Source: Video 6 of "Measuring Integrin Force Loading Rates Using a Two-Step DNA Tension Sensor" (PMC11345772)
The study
The authors build a DNA probe carrying an RGD peptide ligand to follow the force single integrins apply to it. The probe's hairpin opens above 4.7 pN and its duplex shears irreversibly above 47 pN, each step having its own fluorescence signature.

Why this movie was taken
It is one of a set of per-cell videos mapping detected shearing events. An NIH-3T3 mouse fibroblast was seeded for 25 min on glass sparsely coated with probe, then imaged. The greyscale image is reflection interference contrast microscopy (RICM), which shows the cell-substrate contact. Donor and FRET fluorescence were recorded in parallel but are not shown. Red circles, added by automated analysis, mark probes scored as sheared and appear at the time of rupture. Labels give frame number and running event count; axes appear to be pixels. Single panel, 400 frames; acquisition was one image per 10 s, but no clock or scale bar is printed. The image sits at different positions within a black border in the first and last frames; the reason is not stated.

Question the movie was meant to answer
Where and when are probe-shearing events detected relative to the cell?

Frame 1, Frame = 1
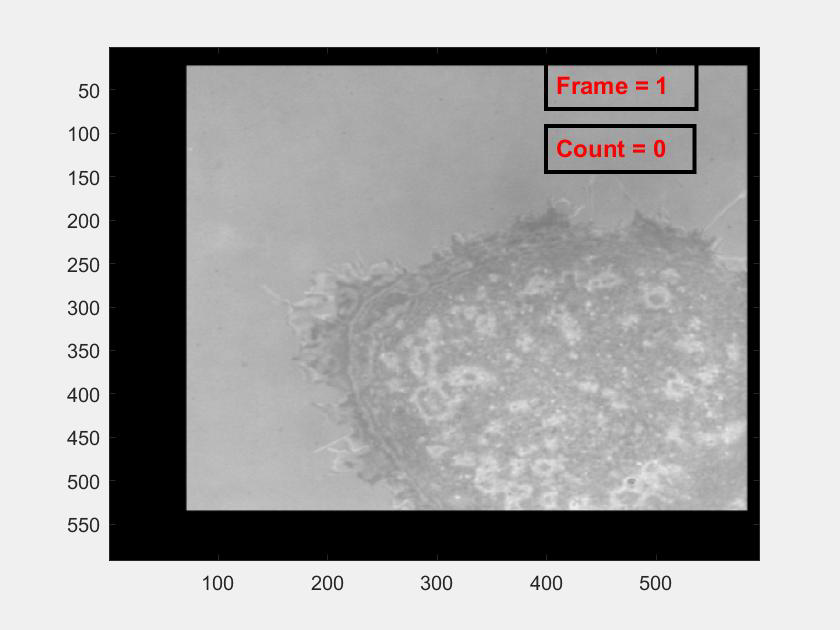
The fibroblast is already well spread on the RGD-coated glass and still has an active margin, although no probe has yet been scored as sheared (count 0). Its integrins bind RGD outside the cell and connect inside, through adaptors such as talin and vinculin, to actin. In fibroblasts generally, actin polymerisation pushes the edge outward while retrograde flow and myosin II pull on bound integrins. Here each probe reports that pull on a single ligand: its hairpin opens above 4.7 pN, and its duplex shears irreversibly above 47 pN, so a marker records a rare, strongly loaded bond.

RICM darkens where membrane lies close to glass, and much of the base, especially the peripheral band, is in close apposition. Paler patches under the interior are probably places where the membrane arches away. Jagged, partly pale lobes suggest lamellipodia or ruffles not fully attached, and thin processes beyond them could be filopodia or retraction fibres. Bands parallel to the edge may be actin arcs or membrane folds, but RICM cannot identify actin or integrins. Part of the cell lies outside the field. The zero count marks the start of scoring; it does not show that force was absent during the preceding 25 min of spreading.

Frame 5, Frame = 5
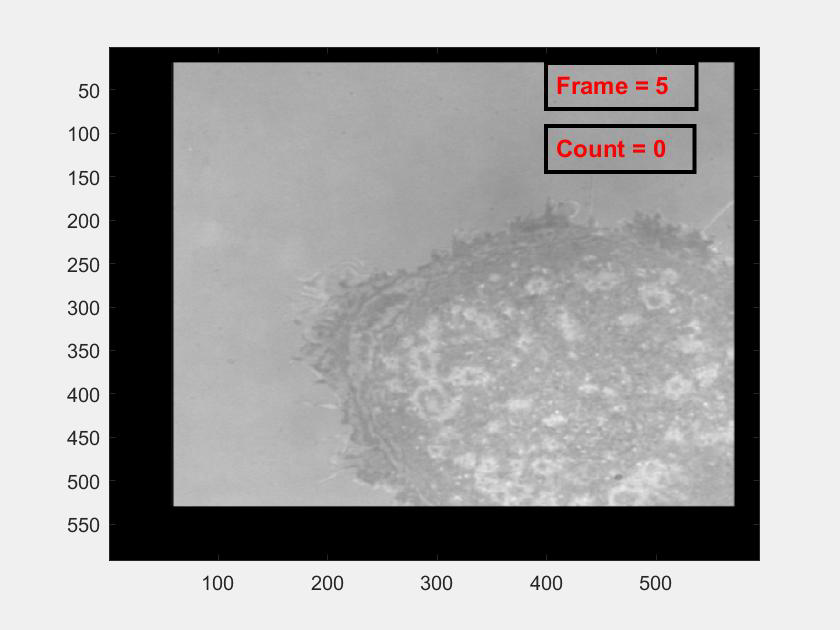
The fibroblast remodels its margin over about 40 s while the rest of its base stays put. At the corner, the broad pale lobe shrinks and breaks into thin wisps, and the long process beyond it fades. Farther along the same side, another pale lobe gives way to dark, toothed contact; its straight process kinks and is largely lost, while a short new process appears between the two lobes.

This fits ruffling, in which actin-driven sheets that fail to anchor fold back or are drawn in, while some membrane settles onto the glass. RICM cannot separate withdrawal from lifting out of range. The interior pale patches and edge-parallel bands persist, so the cell body has not detectably migrated; the image's shift within its border probably reflects drift correction.

The count stays at 0, so visible edge movement alone has not yielded a scored rupture. Integrins may still be pulling below the shear threshold, or on too few of the sparse probes.

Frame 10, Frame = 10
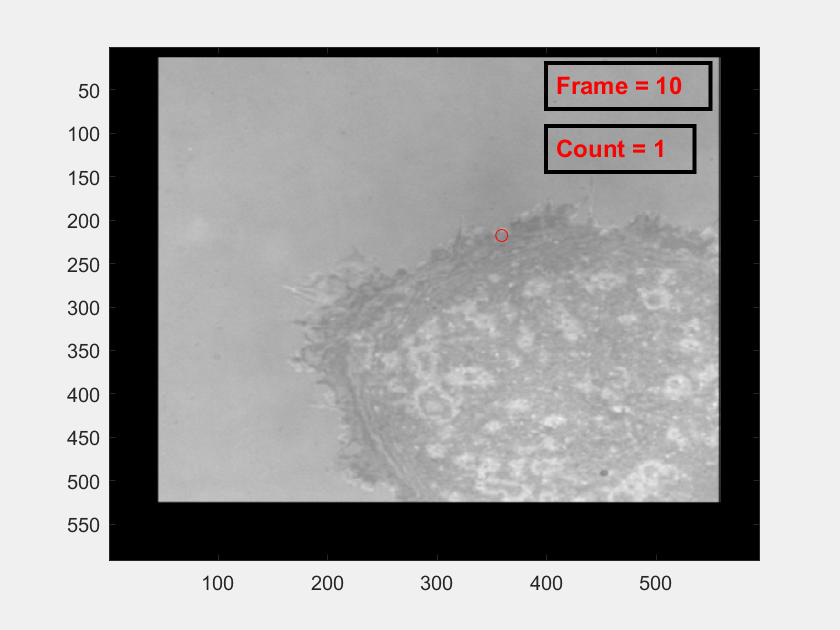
One of the fibroblast's integrins has now probably pulled hard enough to shear its probe. The first rupture is scored at frame 6, in the closely apposed peripheral band just inside the edge and away from the ruffling corner. Actin flow and myosin II probably loaded that bond through talin past the 47 pN threshold. The circle persists and the count stays at 1 through frame 10, so it records a single event, not sustained pulling.

Meanwhile the corner recovers. Its pale wisps sharpen into a spiky fringe, and dark contact spreads outward beneath and between them by frames 8-10, consistent with renewed protrusion settling onto the glass. Along the adjacent side, thin processes shorten or fade, and the wavy edge-parallel bands resolve into a straighter line, perhaps actin bundles coming under tension or a membrane fold.

The interior pale patches hold their position, so the cell body stays put. One event is too few to link rupture to protrusion or retraction.

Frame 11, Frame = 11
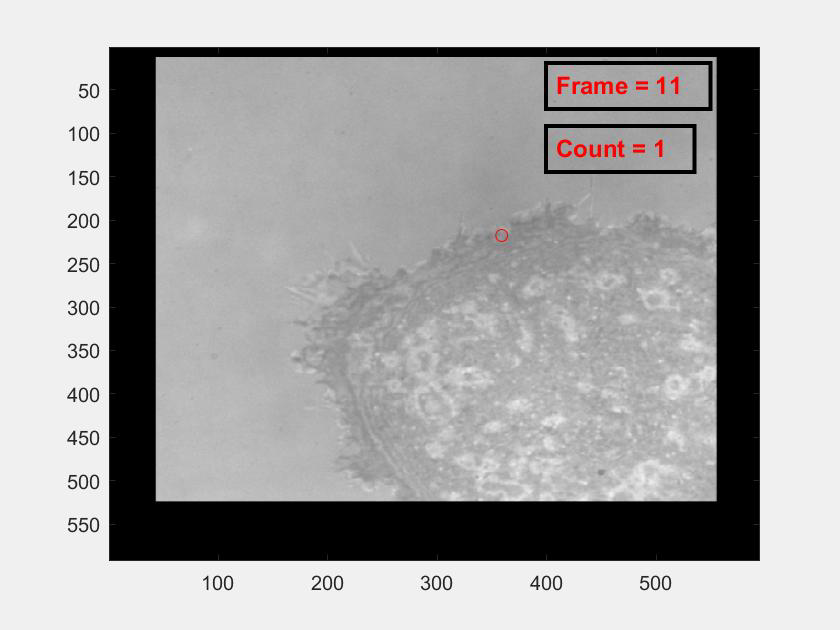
The fibroblast keeps probing beyond its margin while its adhesive base holds, and over this 10 s step no further probe is scored as sheared (count 1). Pale, thin spikes at the corner become more distinct and fan outward, and a slender process stands out beyond the edge along the side carrying the rupture marker. These are probably filopodia or ruffle edges that actin polymerisation has pushed out, or retraction fibres. Because RICM shows only membrane near the glass, a small change in height or focus could also make them clearer.

The dark peripheral contact and edge-parallel bands persist. Several interior pale patches look crisper or more ring-like, perhaps from slight changes in membrane height, but one frame cannot separate this from focus.

The cell stays registered while the image border shifts, supporting drift correction. The persistent circle marks the earlier break, and the unchanged count leaves loading below the shear threshold untested.

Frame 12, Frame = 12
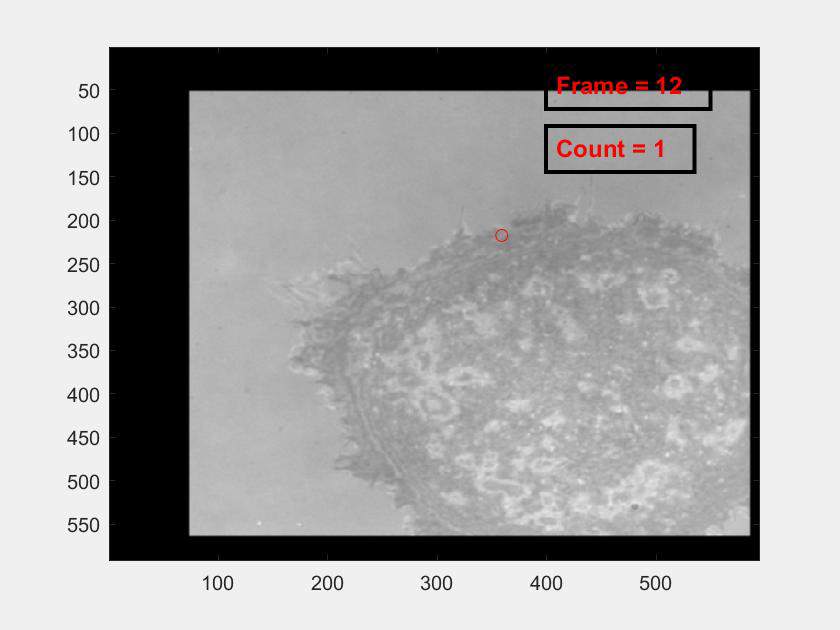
The fibroblast pushes out a pale, sheet-like ruffle at its corner while its base stays anchored, and still no further probe is scored as sheared (count 1). The fan of separate spikes there has become a broader, thinly fringed lobe reaching farther over the glass. Actin polymerisation has probably advanced a lamellipodium whose membrane is not yet closely apposed, since it stays pale in RICM while the contact behind it remains dark. The slender process near the marked side has faded, by withdrawing or lifting away.

The interior pale patches keep their places, though some change outline, suggesting small local changes in membrane height without movement of the cell body. A larger drift correction brings more of the cell's far margin into view; this is not migration.

So protrusion again proceeds without a detected rupture, perhaps because a poorly attached sheet has few integrins engaged with the sparse probes.

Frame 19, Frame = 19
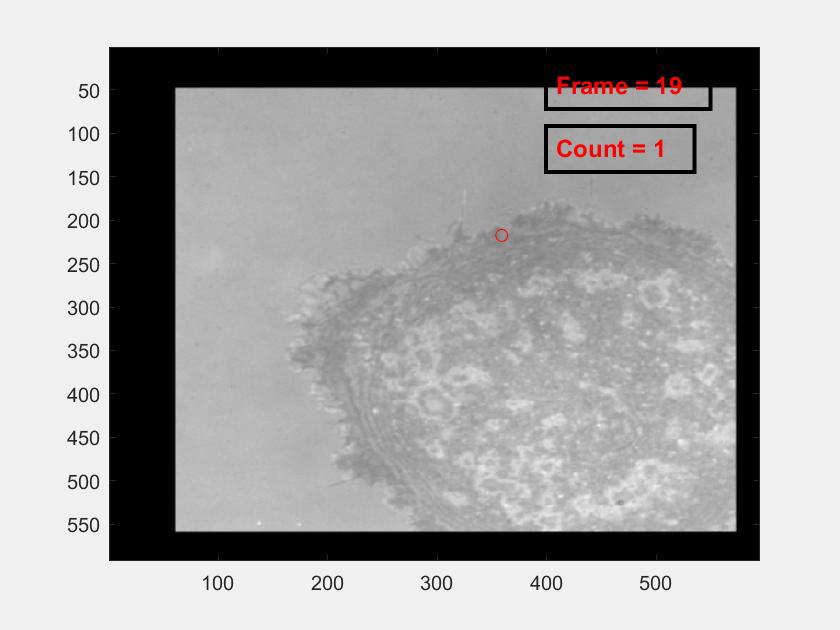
The fibroblast turns its loose corner ruffle into a shorter, better-attached margin over about 70 s, yet no further probe is scored as sheared (count 1). The outermost pale wisps withdraw or lift away by frame 17, while dark contact fills in behind and between the rest, leaving a compact lobe with a short pale fringe. Retrograde actin flow has probably drawn the unanchored sheet back while new adhesions held membrane nearer the glass. The neighbouring lobe also loses its long teeth and becomes blunter, and slender processes reappear beyond the margin, including one near the marked side.

Edge-parallel bands now curve more continuously around the corner and along the marked side. They may be contractile actin arcs assembling behind the protrusions, though membrane folds would look similar. Several interior patches change outline, but the cell body stays put.

Closer contact alone therefore has not produced a scored rupture; integrins could be bound below 47 pN, or miss the sparse probes.

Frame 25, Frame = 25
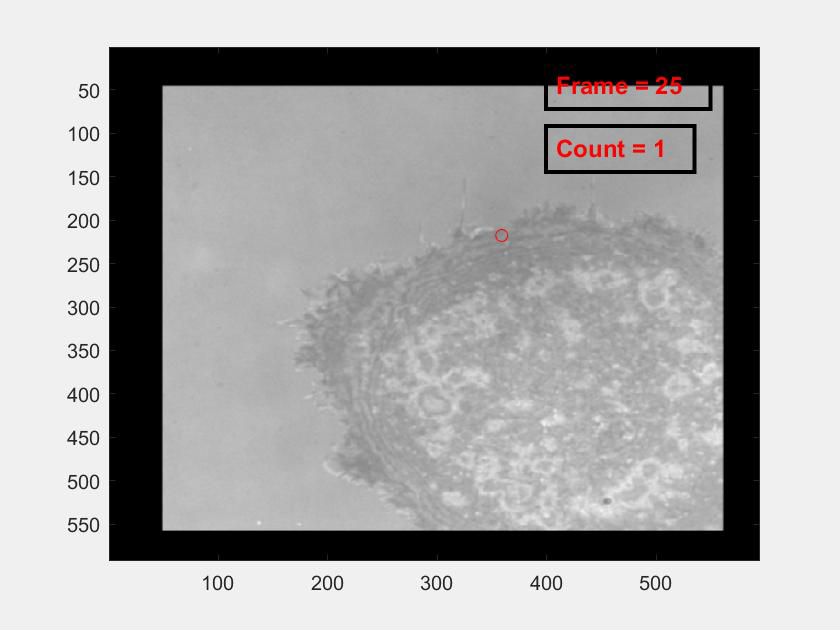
The fibroblast keeps its base anchored while the margin sorts into attached ribs and free tips, and over this minute still no further probe is scored as sheared (count 1). At the corner, the pale fringe gives way to dark, radially pointed contact, with one thin process projecting beyond it from about frame 21. Actin bundles have probably stiffened the edge into filopodia-like ribs that hold membrane near the glass, although retraction between attachment points could leave similar spikes.

The neighbouring lobe loses its straight process almost at once, then darkens and gains a rounded pale rim that persists from frame 22, suggesting a small ruffle or lamellipodium whose front is not yet closely apposed. Slender processes lengthen or appear along the marked side, and a pale rim forms beside the marker by frame 25.

Edge-parallel bands there multiply into fine stripes. Actin arcs or folds could print such lines, but so could interference contours where the membrane slopes or the cell is thin, so their number alone identifies no structure. Whatever they are, they bring no scored pull past 47 pN.

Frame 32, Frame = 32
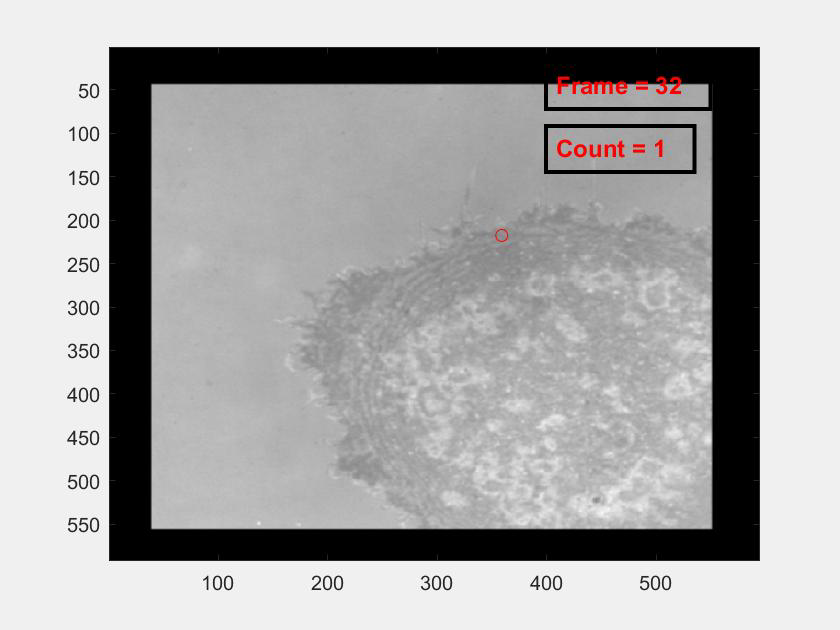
The fibroblast keeps exchanging small protrusions along an anchored margin, and over these 70 s still no further probe is scored as sheared (count 1). The corner keeps its dark, pointed ribs, but by frame 32 a short pale-rimmed bulge has formed on the flank facing the neighbouring lobe. Actin polymerisation has probably pushed out a small lamellipodium there whose front is not yet closely apposed. The neighbouring lobe does the reverse: its pale rim breaks up, then mostly disappears, leaving a smaller dark stub, so that ruffle has been drawn in, lifted away or settled.

Beside the marker the pale rim is also lost, while the longest process tilts away from its earlier line, as a flexible, weakly attached filopodium or retraction fibre might.

The fine edge-parallel stripes persist around the corner and marked side, so they are not fleeting ruffles; a lasting slope in the membrane would keep them there as well as an actin network would. Some interior rings blur or fill in, suggesting local height changes, although focus may contribute. Edge turnover therefore still proceeds without a detected break above 47 pN.

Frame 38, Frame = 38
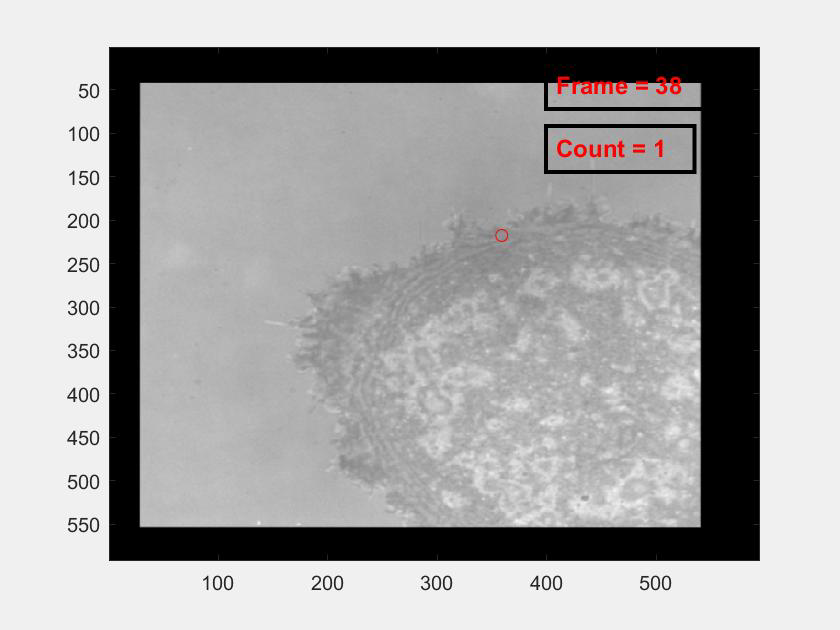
The fibroblast converts its newest corner ruffle into attached, ribbed margin while extending one spike beyond it, and over this minute still no further probe is scored as sheared (count 1). The pale-rimmed bulge on the flank facing the neighbouring lobe persists for most of the interval, then gives way to short dark ribs by frame 38. Its membrane has probably settled onto the glass around actin bundles, although inward withdrawal of the free front could contribute.

Above it, the corner's thin process lengthens early and then straightens, keeping its base on the ribbed edge. That suits a filopodium extended by bundled actin; its pale shaft suggests it is not closely apposed. A second process, between the two lobes, flares around frame 36 and is nearly gone two frames later, so not every probe outward is stabilised. The long tilted process near the marker also fades, while a compact toothed stub remains at its base.

The edge-parallel bands and interior patches hold their positions, so this remains local edge turnover without detected shear.

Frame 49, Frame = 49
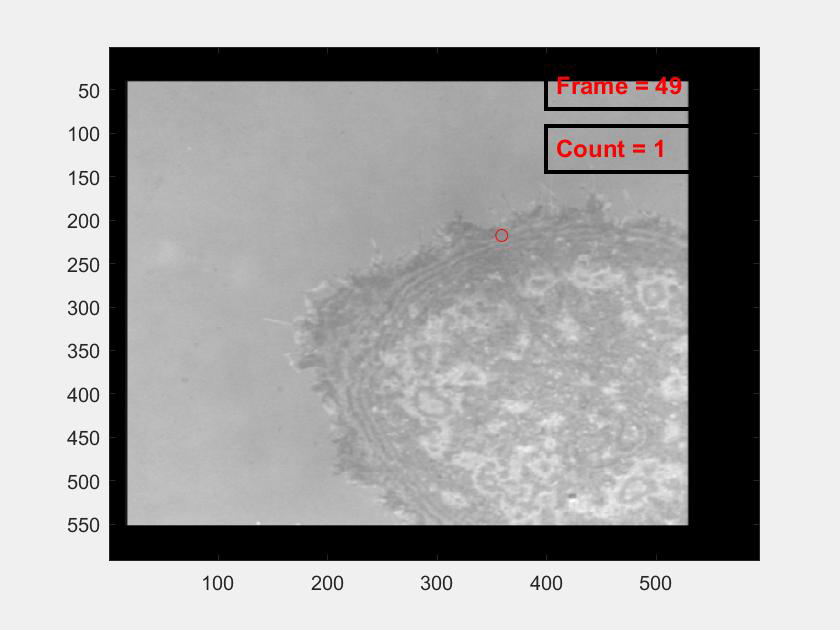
The fibroblast keeps its margin in place while part of its base appears to settle closer to the glass, and over about 110 s still no further probe is scored as sheared (count 1). Edge-parallel bands beneath the marked side read as longer, more continuous stripes by frame 49, and around the corner they have edged outward rather than inward. Actin arcs in other cells move toward the cell centre and fuse as they go (PMC4714978), so this drift weakens an arc reading; contours of membrane height that follow the margin fit at least as well.

Under the interior, several small pale patches shrink or fade, while larger rings near the band keep their places with thinner, clearer outlines. The membrane probably comes down locally between longer-lived arches.

At the corner, the long process holds its base, so this filopodium (or retraction fibre) outlasts most others. Beside it a thin pale fringe re-forms late, probably renewed lamellipodial ruffling, as the neighbouring lobe flattens into the margin. New spikes also appear along the marked side. This closer contact again brings no detected rupture.

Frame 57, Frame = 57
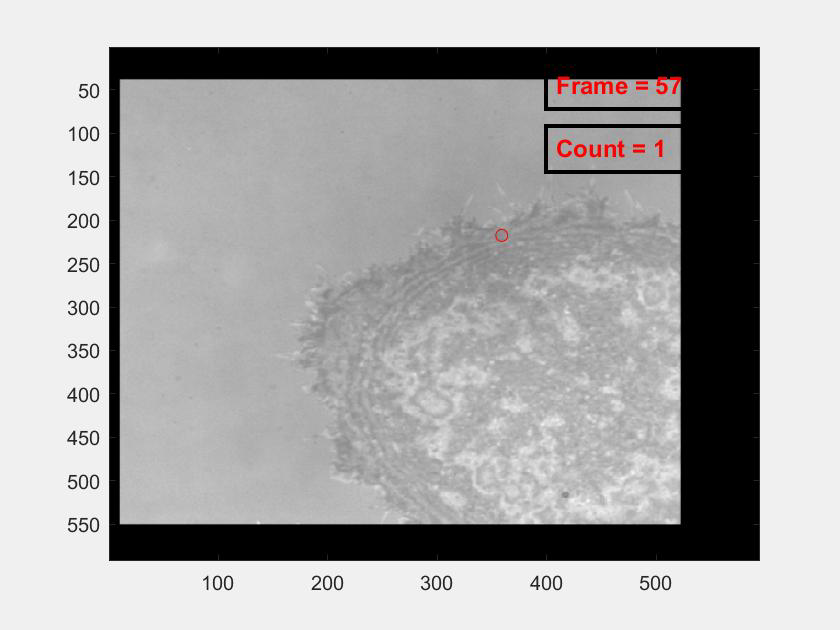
The fibroblast again replaces protrusions at its margin while its base and edge-parallel bands hold, and over about 80 s no further probe is scored as sheared (count 1). The corner's long process, which had outlasted its neighbours, is lost by frame 57, and a shorter one stands farther along the ribbed edge. That filopodium (or retraction fibre) has probably been drawn in or has lifted away, so its attachment was not permanent. The pale-fringed bulge beside it gives way to dark ribs with fine free tips, repeating the earlier sequence of ruffle, then closer contact.

Along the marked side, slender spikes lengthen or appear on both sides of the marker, probably through bundled actin growth, yet the marked spot gains no new event. The edge-parallel stripes persist, showing a stable relief of the membrane over the glass, whether or not contractile actin shapes it.

The larger interior rings keep their places while their outlines soften or break up. Focus may contribute here, so the earlier reading of the base settling closer to the glass remains tentative.

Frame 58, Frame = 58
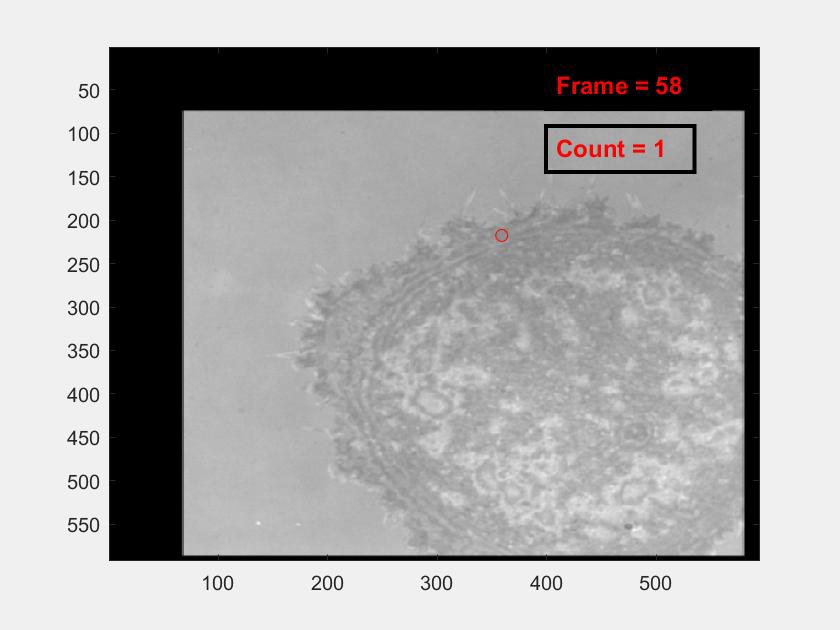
The fibroblast holds its contact pattern over this 10 s step, and no further probe is scored as sheared (count 1). The ribbed corner, edge-parallel bands and larger interior rings stay registered while the image border jumps, so the apparent change is a large drift correction rather than migration.

That shift exposes more of the far side, where a dark peripheral band, with faint edge-parallel stripes in its upper part, curves around the patchy interior. The cell therefore seems to keep a similar organisation around much of its perimeter: a closely apposed rim enclosing a base that arches off the glass in places. Such a layout suits a spread cell without one dominant front, though part of the margin is still outside the field.

Spikes near the marker look slightly sharper, which could reflect small height or focus changes. The dark interior speck moves with the camera field, so it is not an adhesion.

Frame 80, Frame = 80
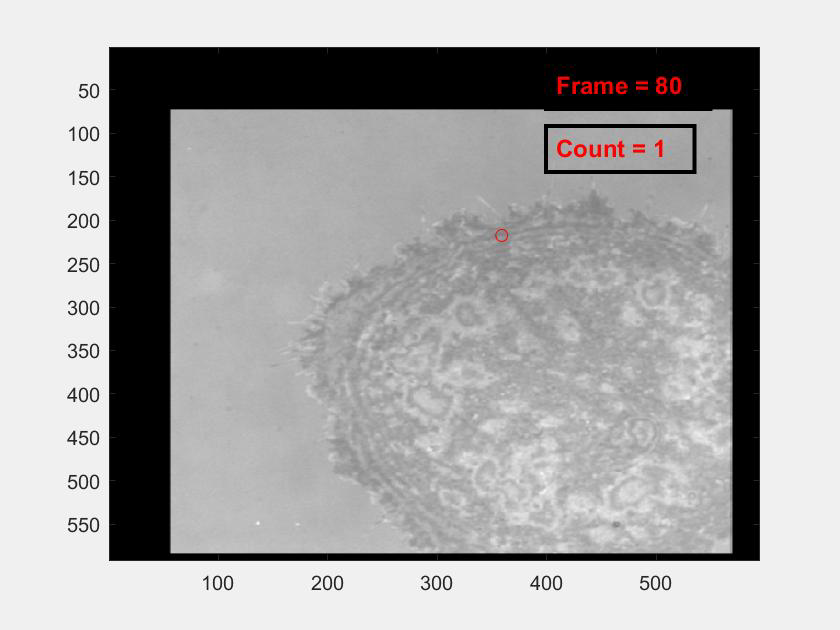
The fibroblast spends these 220 s turning over its edge and reshaping the membrane under its interior, and no further probe is scored as sheared (count 1). The cell stays aligned with specks fixed to the glass, so its body has barely moved.

The corner keeps its slender process until about frame 73, then shows only shorter remnants among a broader fan of spikes. One filopodium (or retraction fibre) has probably been drawn in or lifted as neighbours grew. A process on the lower flank appears by frame 62, persists past frame 69 and is gone by frame 80, and the shallow notch above this flank becomes smoother.

Under the interior, pale areas gradually become more discrete and rounded, including patches inward of the marked side. Membrane there probably lifts between closer contacts, which suits local remodelling better than the uniform settling I suggested earlier, though focus may contribute.

The edge-parallel stripes remain and, around the corner, still creep outward if they move at all. That is the wrong direction for actin arcs, so they more likely map the slope of the membrane behind the rim.

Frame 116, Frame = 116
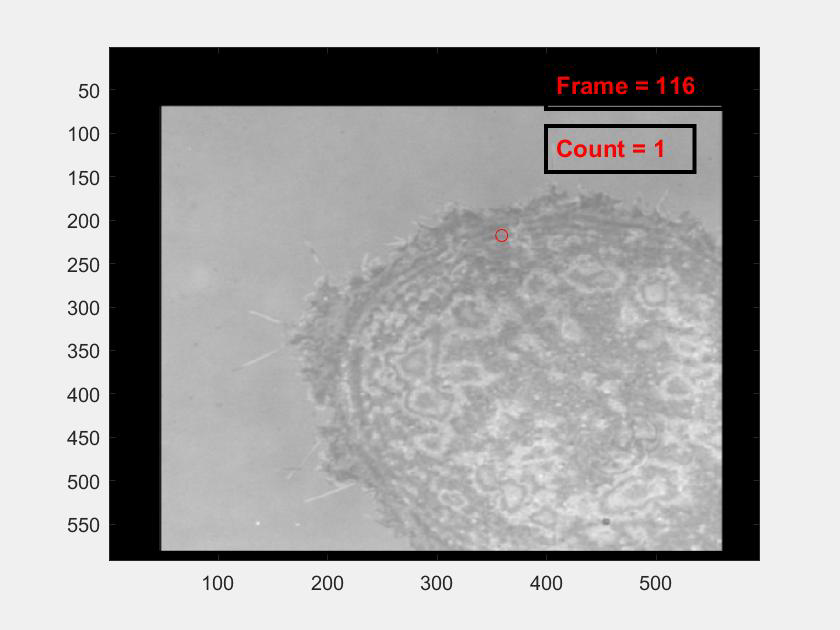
The fibroblast inches its margin outward while its base arches into larger domes, and over these six minutes still no further probe is scored as sheared (count 1). Relative to specks fixed on the glass, dark contact advances slightly beyond the marker and at the lower flank, so a little of the edge turnover has become net spreading.

At the corner, a long process and a shorter one stand out by frame 98; two diverge from the edge at frame 116, with a further one on the lower flank. Bundled actin has probably extended them as filopodia, although their pale shafts suggest little close contact.

Under the interior, scattered patches below the upper margin join into a closed, grey-centred ring by frame 98, which persists. In RICM, a dome rising past the first bright fringe would look like this, supporting local lifting between contacts.

Around the corner, fine stripes give way to fewer, broader bands that move outward or hold, not inward. Wider spacing is what interference contours would show on a gentler membrane slope, so this reads better as a change in cell relief than as merging actin arcs. Neither spreading nor this change brings a detected rupture.

